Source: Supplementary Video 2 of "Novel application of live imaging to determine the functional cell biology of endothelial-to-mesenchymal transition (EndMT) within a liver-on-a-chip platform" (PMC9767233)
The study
The authors build a fluorescent reporter for EndMT and use it to image human liver sinusoidal endothelial cells (LSECs) live in a microfluidic chip. LSECs and HepG2 hepatocytes occupy two overlapping channels separated by a porous membrane (7 µm pores).

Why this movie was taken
It is the representative video of a chip perfused with TGFβ2 (10 ng/ml) and TNFα (1 ng/ml) for 48 h before imaging; a companion video shows untreated cells, and nothing in the frames themselves tells the two apart. Green is CNN1-Rep, eGFP driven by the calponin-1 promoter, carried by LSECs transduced 24 h before seeding. The hepatocyte layer is false-coloured red for contrast. Single panel. The methods describe z-stacks of each field taken about every hour over 24 h; no clock or scale bar is visible.

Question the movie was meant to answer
Which LSECs show reporter signal under this treatment, and how do their shape, brightness and position behave over time?

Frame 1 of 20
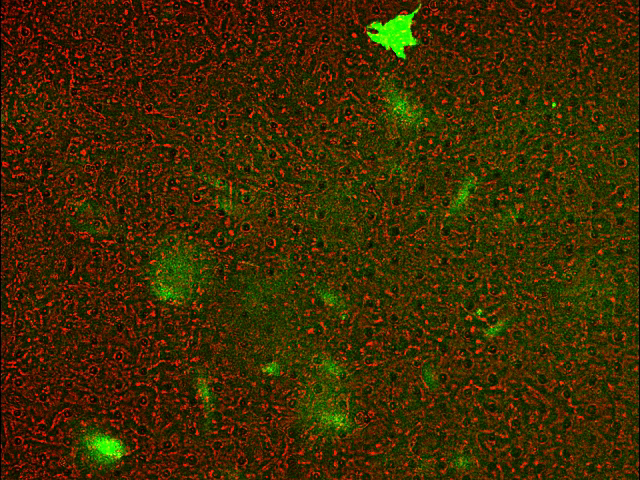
This chip rebuilds the liver's sinusoid wall: LSECs face HepG2 hepatocytes across a porous membrane, so the two layers stay apart but can exchange soluble signals. In the liver, LSECs form a thin, fenestrated lining that filters blood to hepatocytes. TGFβ, acting through SMADs, can push endothelial cells toward a contractile, mesenchymal state, and TNFα enhanced TGFβ2-induced EndMT in lymphatic endothelial cells (PMC7194440). Calponin-1 is an actin-binding protein of contractile cells, so CNN1-Rep eGFP reports activity of its promoter, not calponin protein or completed EndMT.

After 48 h of cytokines, reporter output is already very uneven between cells. One LSEC near the upper edge is intensely bright, broad and angular, with pointed processes that suggest a spread, adherent cell. A second strong signal, at the lower left, is compact and blurred, while about fifteen weaker patches, several elongated, are scattered between them; their soft edges, and two much broader diffuse discs, probably reflect cells lying out of focus, so their shape and brightness are uncertain. Differences in promoter activity or in reporter copies per cell could both explain the range. Silent or untransduced LSECs are invisible here, so the responding fraction cannot be read. The hepatocyte layer appears continuous, and the small dark discs form a regular lattice, as expected for the membrane pores. Later frames will test whether these LSECs move, reshape or change expression.

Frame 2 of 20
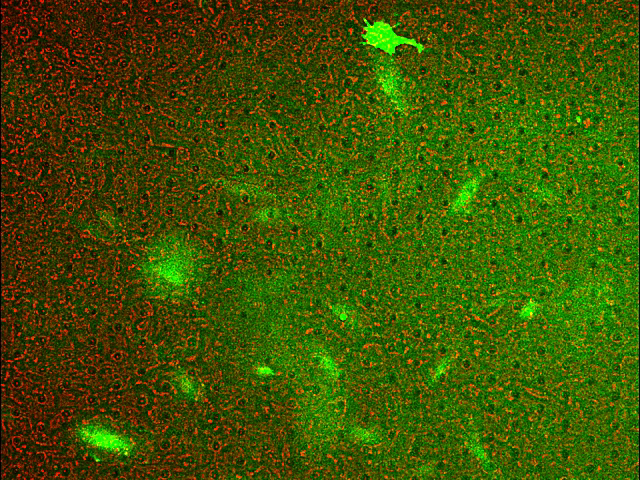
The brightest LSEC is remodelling its cytoskeleton, and so is alive and motile rather than fixed in a contracted state. Its broad, angular body has gathered into a rounder mass fringed with short spikes on one side, with a single long process on the other. The spikes probably mark actin-rich protrusions or retraction fibres, and the process could be a trailing tail or a new extension; the next frames should show which end leads. Its dim neighbour has moved up toward it and now almost touches it.

Several dim LSECs have shifted or tilted, while one elongated cell at right of centre stays almost in place, so motility varies between cells. The dark discs hold their positions, which supports reading them as pores and rules out stage drift. The lower-left LSEC now looks elongated, through reshaping or better focus.

Reporter-channel background roughly doubles across the whole field, most strongly on the right and between cells as well as in them, so brighter dim cells in this frame cannot be read as promoter induction.

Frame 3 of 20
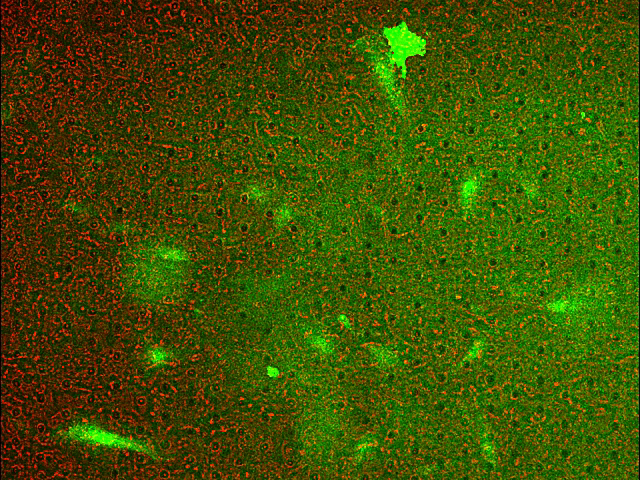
The brightest LSEC is crawling, and it answers the earlier question about its ends. Its body has advanced by about half its own width to where the long process pointed, so that process was probably a leading protrusion and the spiky side a retracting rear. The cell has since spread into an angular shape with a new projection that reaches over the dim neighbour below, which suggests its polarity is being reset rather than held. Actin-driven protrusion and actomyosin pulling would produce this cycle.

The lower-left LSEC has lengthened into a tapered spindle, favouring real elongation over a focus change. Two objects above and to its right have instead become compact: a dim LSEC and, closer to the centre, a smaller, sharper and brighter body. Partial detachment or stress could do this, or the small body may be a shrunken cell or fragment.

Several dim signals appear displaced in different directions while the pores stay put, arguing for individual migration over drift or flow carrying them, though the long interval leaves some identities uncertain. None shows a clear reporter rise, so movement here is not evidence of new promoter induction.

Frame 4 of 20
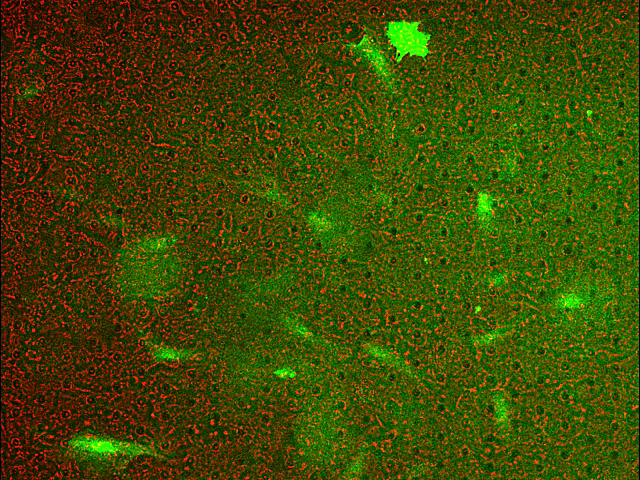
The brightest LSEC has pulled in its projection toward the dim neighbour and stayed almost in place, so that extension did not set a new direction of travel. It is now a compact star with short points around its edge, a shape consistent with a cell that is well anchored but has no single dominant front. The dim neighbour has moved on, opening a gap between them, with a forked process at its far end. It was already travelling this way before the two touched, so the separation is better explained by its own continued crawling than by contact repulsion.

The dim LSEC that had compacted near the lower-left spindle has lengthened again, so its rounding was reversible, and no daughter pair is visible to support division. The small bright body nearer the centre also lengthens but covers hardly more area, so it cannot be called re-spread.

Other dim LSECs also lengthen or shift between fixed pores, while the lower-left spindle barely advances: elongation alone does not predict migration. A faint patch near the left edge has become clearer, but arrival or refocusing could explain it as well as promoter induction.

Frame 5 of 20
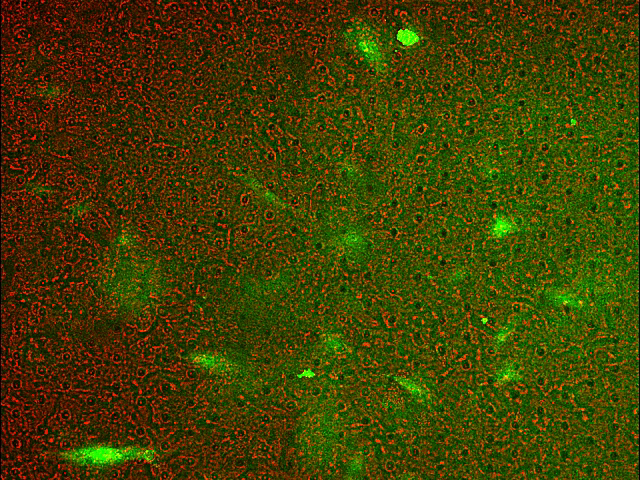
The brightest LSEC has abruptly lost its spread shape: its points are gone and a smooth, rounded body of less than a quarter of the former area remains almost in place. So the anchoring inferred from the star in the last note was short-lived. The cell has probably released adhesions while cortical actomyosin tension pulled it in. Entry into mitosis, reversible contraction or early death could all look like this; re-spreading, a daughter pair or fragmentation would separate them. Its reporter stays intense, as expected if existing eGFP is packed into a smaller footprint.

Several LSECs across the centre, including the dim one that had re-spread, have moved the same general way, rightward and down, past fixed pores. The small bright body moves that way too, although it may not be an intact cell. That hints at a shared directional bias, perhaps from flow or neighbour coupling. However, the lower-left spindle stays put and the brightest cell's neighbour shifts away the other way, so passive transport of the whole layer is unlikely.

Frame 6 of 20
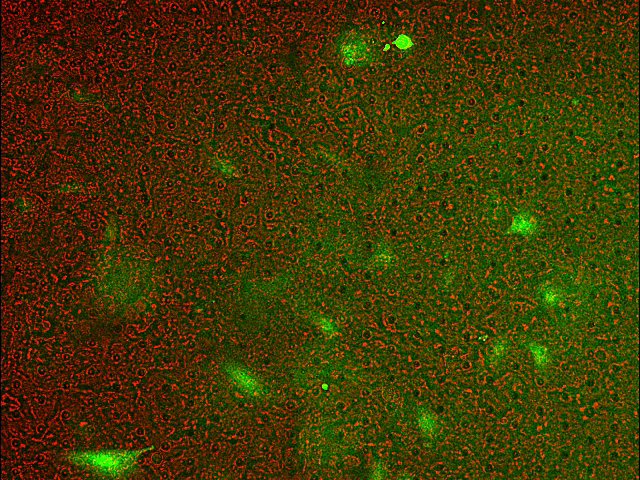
The brightest LSEC is still contracting, and it now sheds material: its body is about a quarter smaller than one frame ago and rounder, drawn to a point toward its neighbour, with small reporter-bright pieces lying just off that side. Of the outcomes set out last time, this leans toward early death with blebbing, and no daughter pair supports mitosis. Retraction fibres breaking off a living cell could leave similar pieces, so re-spreading is still possible. The neighbour itself has drawn in to a rounder, patchy shape.

Near the lower centre, the small bright body followed since the start collapses into a smooth sphere about the size of a 7 µm pore, with roughly a third of its previous area. That is small for an intact LSEC, so it is probably a cell fragment or apoptotic body, and such specks should not be scored as strong responders.

The lower-left spindle has broadened into a triangle with a fine process, remodelling almost in place. Other LSECs keep crawling: several continue toward the lower right, but at least one on the right seems to move upward and another back left, weakening the shared bias I suggested.

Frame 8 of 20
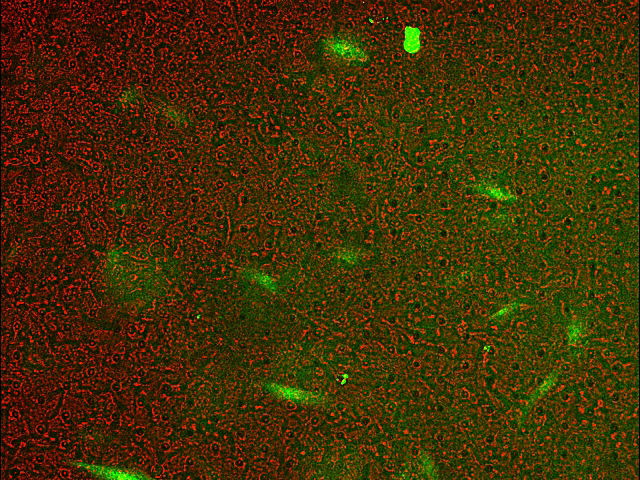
The brightest LSEC has swollen and pinched, which could be a late attempt at division or large blebbing. Its body first plumps up beside the shed pieces, then covers nearly twice the area it had at its smallest and becomes two nearly equal, smooth lobes joined at a waist. An actomyosin ring pinching a rounded cell would give two such lobes, but the waist is shallow, barely narrower than either lobe, and the shed pieces and swelling fit a dying cell's blebs just as well. Two re-spreading daughters are the test. If it is division, strong CNN1 reporter signal does not mean this cell has left the cell cycle.

The small sphere near the lower centre has broken into a cluster, supporting cell debris.

Many LSECs, including the bright cell's neighbour, have drawn out into spindles, suggesting polarised cytoskeletons. Several now move up and back left while the lower-centre one continues rightward and the lower-left spindle slides toward the lower edge. Such reversals and opposing paths fit active crawling better than a steady flow-driven bias, without clear reporter induction.

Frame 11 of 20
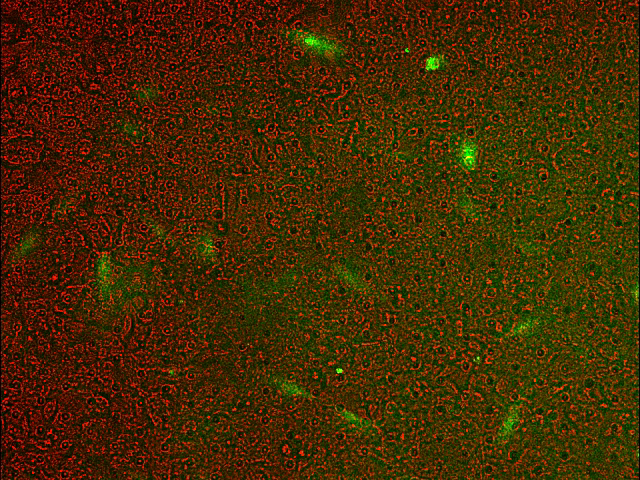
A different LSEC, the lower-centre spindle, gives the clearest division so far. It keeps edging rightward, then appears as two compact, touching, intensely bright bodies, and by now two slim spindles lie apart along nearly the same line. That sequence fits mitotic rounding, cytokinesis and re-spreading of daughters, so a CNN1-reporter-positive cell can still cycle under these cytokines. The brief brightening probably came from eGFP packed into rounded cells rather than promoter induction, since both daughters are dim again and together hold about as much signal as the parent did before it rounded.

The brightest LSEC fails the same test: its two lobes merge into one knobbly body that turns granular, shrinks to about a quarter of its area and loses most of its signal within two frames, with no daughters. The lobes were therefore probably blebs of a dying cell. Reporter loss fits leakage through a failing membrane, though defocus could contribute.

Its neighbour crawls away up and left along its long axis, while the right-of-centre spindle turns upright, shortens and climbs. The lower-left spindle has left the field and another LSEC has entered at the left edge, so field counts mix migration with expression.

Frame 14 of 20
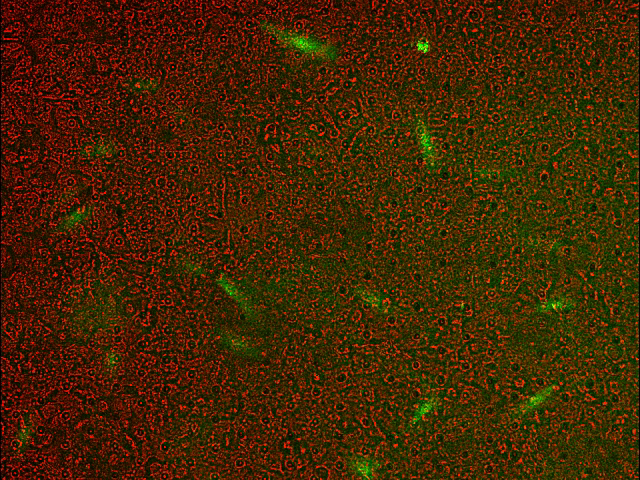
The two daughters confirm the division and are now dispersing as independent cells: their gap nearly triples, as one backs away up and left while the other travels right. The right-hand daughter first stretches into a very thin spindle, then swings its axis upward and shortens again, so its polarity is rebuilt over successive frames. Dispersal may help daughters occupy free membrane, though that is a guess.

The brightest LSEC never re-spreads. Its compact, granular remnant shrinks further and drifts up and left by more than its own width, strengthening the death reading. One shed speck remains faintly beside it, while the debris near the lower centre has gone, probably washed off or out of focus.

Its neighbour has nearly stopped yet grows longer, and the right-of-centre spindle runs left before slowing and slimming, so these cells extend as they pause. A left-side LSEC instead heads down while the one that entered nearby climbs rightward, with no shared direction. Two signals appearing at the lower edge look like arrivals. Existing cells show no sustained reporter rise, so promoter induction remains undetected while shape and position change continually.

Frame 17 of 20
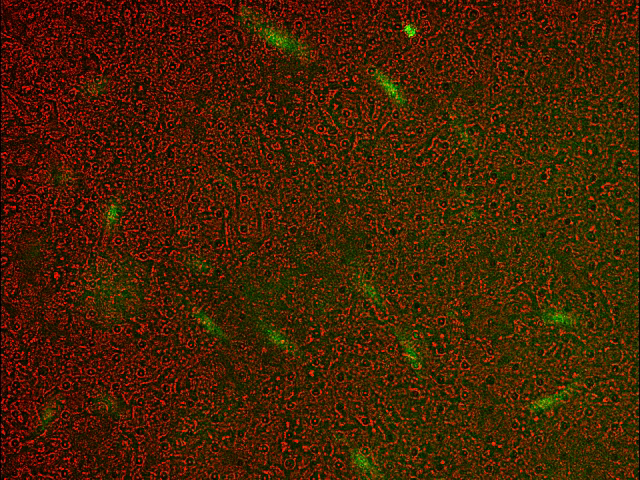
The LSECs across the middle of the field now share both an axis and, mostly, a direction. Most elongated cells there lie along the same oblique line, and most of the moving ones crawl up and left along it. The right-of-centre spindle tilts into line as it runs that way. The lower-centre cell, probably the right-hand daughter, climbs steadily while swinging its long axis through upright into this orientation. The dead cell's compact remnant still holds reporter and drifts the same way at about a third of their pace, so flow or a moving unseen layer may add to active crawling. Neighbours that give no signal, membrane cues or shear could set the axis; the frames cannot choose. Cells near the left edge and at the lower right keep other angles, so alignment is partial.

The left-hand daughter, also heading up-left, comes close to a spindle running the opposite way, down-right, and the two appear to slide past each other and keep going. That one cell shows the bias does not bind every cell, and contact need not repel.

Several faint LSECs dim, perhaps leaving focus, while the whole field's background also fades; none shows sustained promoter induction.

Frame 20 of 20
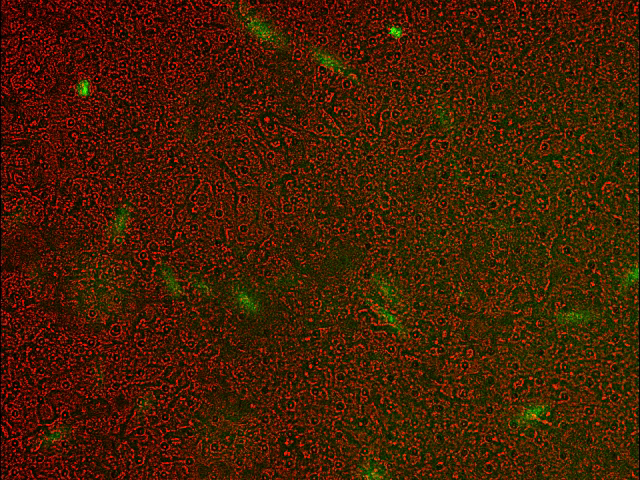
A dim LSEC at upper left abruptly rounds into a compact, intensely bright body, then lengthens slightly and turns uneven, brighter along one side and grainy on the other. This resembles the mitotic rounding seen in the earlier dividing cell, but the movie ends before any daughters separate, and a dying cell could look the same. The jump from a faint patch within about one interval probably reflects existing eGFP being packed together and brought into focus; promoter induction alone is unlikely to act so fast.

Most aligned LSECs keep moving up-left. The spindle left of centre that had been running down-right has reversed to join them. The two lower-centre LSECs come together: the lower one climbs until they overlap side by side, slowing as it does. The right-of-centre spindle also slows behind the cell ahead of it. Contact may restrain crawling here, unlike in the earlier pass-by.

Over the movie, reporter-positive LSECs crawl, reshape, and at least once divide, yet none shows sustained brightening; the steadily fading field could hide a modest rise. In the companion movie listed as untreated, reporter-positive LSECs also crawl, reshape and divide, so these behaviours cannot be credited to the cytokines.

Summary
The chip keeps LSECs and HepG2 hepatocytes in separate layers joined by a porous membrane, and CNN1-Rep reports calponin-1 promoter activity in transduced LSECs. With stacks about hourly, each frame is probably roughly an hour, though no clock confirms this.

At frame 1, after 48 h of TGFβ2 and TNFα, one LSEC is intensely reporter-positive and spread, a second is strong, and about fifteen are dim. The brightest crawls and reshapes through frame 4, contracts to under a quarter of its area at frame 5, sheds pieces at frame 6, swells into two lobes by frame 8, and is a shrunken granular remnant by frame 11, so it probably died. A lower-centre spindle rounds and gives two daughters by frame 11, which move apart by frame 14. Other LSECs elongate, turn and reverse, probably by actin-driven crawling, because the membrane pores stay fixed. From frames 14 to 20 many cells in mid-field share an oblique axis and most move up-left along it. By frame 20 an upper-left LSEC has rounded and brightened, with its fate unseen.

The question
The movie answers this partly. A sparse, uneven set of LSECs shows reporter, from one very bright cell to many near background (frames 1 and 4). Shape is dynamic: cells switch between spread, compact and spindle forms (frames 4, 6 and 14). Most shift position, often reversing, and some enter or leave the field. Brightness shows no sustained rise; the brief peaks accompany rounding (frames 10 and 19), while the brightest cell loses most of its signal as it shrinks (frames 9 to 11). The reporter-channel background doubles at frame 2 and then falls by more than half, so bleaching or clearing medium could hide a modest rise. Silent cells are invisible, so the responding fraction is unknown. The companion movie listed as untreated has roughly a third to a half as many reporter signals per frame, but its cells also crawl, reshape and divide. With one field per condition and unknown transduction, no cytokine effect or completed EndMT can be shown.

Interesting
The most strongly reporting LSEC appears to die while dim ones persist. High promoter activity, vector load or eGFP toxicity might make cells vulnerable, or this is chance; the brightest cell in the untreated companion keeps reshaping to the end. I am fairly confident of death but have no confidence in the link from one cell. A death dye, caspase reporter and constitutive-promoter eGFP control, scored across many cells, would test it.

A reporter-positive LSEC divides here, and one appears to in the companion, so promoter activity need not mean cell-cycle exit. I am confident of the division, but residual eGFP could outlast promoter activity: the two daughters together hold about the parent's signal. A destabilised reporter combined with FUCCI, a cell-cycle sensor, would show whether the promoter is active in cycling cells.

Elongated LSECs in mid-field share an axis and mostly one direction along it (frames 14 to 20). One runs the other way, appears to slide past a daughter cell, then reverses to join the rest. The dead remnant drifts the same way but more slowly, so flow may contribute. Shear, membrane texture or unseen neighbours could set the axis. My confidence is moderate for alignment and shared direction and low for cause. Changing flow direction and labelling all LSEC nuclei and junctions would help separate these.

